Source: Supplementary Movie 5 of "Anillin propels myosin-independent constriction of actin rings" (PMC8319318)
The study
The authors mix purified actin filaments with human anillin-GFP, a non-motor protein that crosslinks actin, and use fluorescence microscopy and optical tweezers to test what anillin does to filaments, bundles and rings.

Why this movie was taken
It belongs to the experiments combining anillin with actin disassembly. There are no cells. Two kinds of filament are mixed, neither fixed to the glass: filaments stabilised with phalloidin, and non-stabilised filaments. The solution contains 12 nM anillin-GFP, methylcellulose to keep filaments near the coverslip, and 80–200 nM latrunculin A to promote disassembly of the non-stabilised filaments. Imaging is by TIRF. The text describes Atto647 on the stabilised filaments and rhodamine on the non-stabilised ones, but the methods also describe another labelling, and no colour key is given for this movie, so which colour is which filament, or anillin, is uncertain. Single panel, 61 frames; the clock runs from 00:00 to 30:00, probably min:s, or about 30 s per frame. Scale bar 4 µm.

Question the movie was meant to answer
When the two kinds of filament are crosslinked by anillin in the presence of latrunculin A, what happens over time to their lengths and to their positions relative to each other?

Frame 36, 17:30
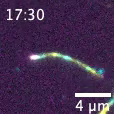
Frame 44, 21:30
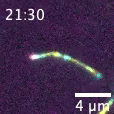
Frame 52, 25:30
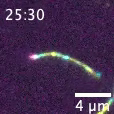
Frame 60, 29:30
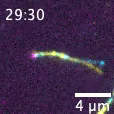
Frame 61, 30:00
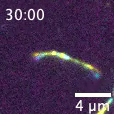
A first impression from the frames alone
Disassembly and sliding come apart: the partner's end retreats beneath a segment that no longer follows. Frames: up to about 18:00 the segment stays at the partner's end. From about 22:00 to 24:00 the partner's label withdraws from the segment's outer part, while the segment keeps its position relative to the inner anillin-like spot and mid-bundle patches. The projecting part stays through 28:30. Inference: if anillin sliding works to conserve overlap, this is a failure of that rule within one filament pair that obeyed it minutes earlier. Too few crosslinks, friction from clustered anillin, surface adhesion of the segment, or bleaching of the partner's last stretch could explain it. The anillin-like label also weakens on the projection, which favours real loss of overlap over bleaching.

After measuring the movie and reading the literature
Actin end retreats but crosslinked filament stays put
In one filament pair, a short stable actin filament tied by anillin to a longer dissolving one moved with the dissolving end in two retreats, but in the third it stayed put while the labelled end shrank back about a quarter of a micrometre beneath it.

What cannot be tested here comes first: the cause. No raw data, anillin counts or set of pairs are available, and the one indirect test for a second partner filament came out unfavourably.

The paper argues that when a latrunculin-treated actin filament shrinks, a short stabilised filament crosslinked to it by anillin follows the shrinking end and full overlap is kept. The first reader thought this rule fails late in Movie 5. Fig. S3 gives the colour key: cyan disassembling, magenta stabilised, yellow anillin.

The observation holds for one pair. After the partner's end reached the segment I count three retreats. In the first two the segment moved too (1.31 of 1.87 px, then 4.91 of 4.77). In the third, 21:30-24:00, it moved 0.19 px while the cyan edge went back 2.30. The gap grew by 0.24 µm and lasted to 28:30, and an independent anillin spot gives the same answer. Under the outer segment cyan fell to 0.34 and anillin to 0.68, with magenta unchanged; none of 20 interior bins fell below 0.7. Bleaching is therefore unlikely here, and the raw channels argue against an unmixing artefact.

Several measurements limit this. A small lag was present from about 12 min. The anillin edge barely moved. The offset eased slightly later. The late cyan edge is broader by about 1 px, and two thirds of the anillin remains, so a second, dim partner filament may still lie beneath. The shift is near the resolution limit, and most of the overlap persists.

The likeliest account is disassembly at an ordinary rate (about 0.65 subunit/s against 1.2±1.1) with a drive too weak to move the segment. Friction is the paper's own general brake, but pinning or a second filament would look similar.

It does not repeat cleanly. Movie 6 looks alike at its right end, but 2 of 23 interior bins there lose as much label, so I no longer count it. Movie 7 is not a usable test.

The paper plots the event without comment: the Fig. S3 kymograph shows the late step and a magenta fringe, while its stills end at 20 min. The reported correlation, 0.90 over 13 events, leaves room for lapses. This is one unfollowed retreat of three in one published example: real, modest, and of a known kind, stalled sliding.

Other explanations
Second partner filament, about 0.25: another non-stabilised filament, dim or sparsely labelled, still lies under the segment and only one end retreated. For: cyan is stepped along the bundle; the cyan edge broadens by about 1 px after the event, which my added test did not need to show. Against: anillin also falls there, though more anillin (0.68) than cyan (0.34) remains, which itself fits a remaining partner. An early wide edge (4.10±0.92 px, frames 20-32) means width alone does not decide.
Local dye loss, about 0.08: for, patchy label; against, 0 of 20 interior bins fall below 0.7 in Movie 5 and anillin falls too. It is not excluded in Movie 6.
Pinning to glass or a defect, about 0.12: for, the segment is still; against, its jitter does not fall (x 0.28 to 0.39 px, y 0.12 to 0.32). This is a weak test.
Display or colour artefact, about 0.05: channels are visibly displaced at the free end and in frames 59-61; against, raw channels agree, little clipping at the left tip, and the offset lasts 10 frames.

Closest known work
Nearest: PMC8319318 (opened, the source). Same pair and assay; the event is plotted in the Fig. S3 kymograph and friction is offered as a general brake. Left as new: a description and measurement of one retreat that was not followed in a pair presented as following.
PMC1936222 (opened): theory of stress from depolymerising actin with passive end-tracking crosslinkers that stay bound 'for some time'; no observed failure to follow in the passages read.
PMC6200392 (opened): PRC1-Kif4A microtubule sliding stalls at a stable overlap, with 5% premature stalls possibly non-specific; motor-driven, no disassembly.
PMC12402178 (search extract only): anillin crosslinks microtubules with actin.
Ase1 and friction papers cited by the source were not opened.

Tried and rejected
General and local bleaching as the main cause in Movie 5 (0 of 20 interior bins). Tracking drift (two references). Saturation as sole cause. Movie 6 as a repeat: withdrawn after its interior control gave 2 of 23 bins with as large a fall, and after the fall proved gradual over frames 41-46 and not abrupt. Edge width as proof of a single partner end: came out against (broader late). Reduced jitter as a sign of adhesion: not seen. Half-height edge in Movie 6 (bimodal). Frames 59-61 left out because the colours are displaced and magenta nearly vanishes (2169 to 225).

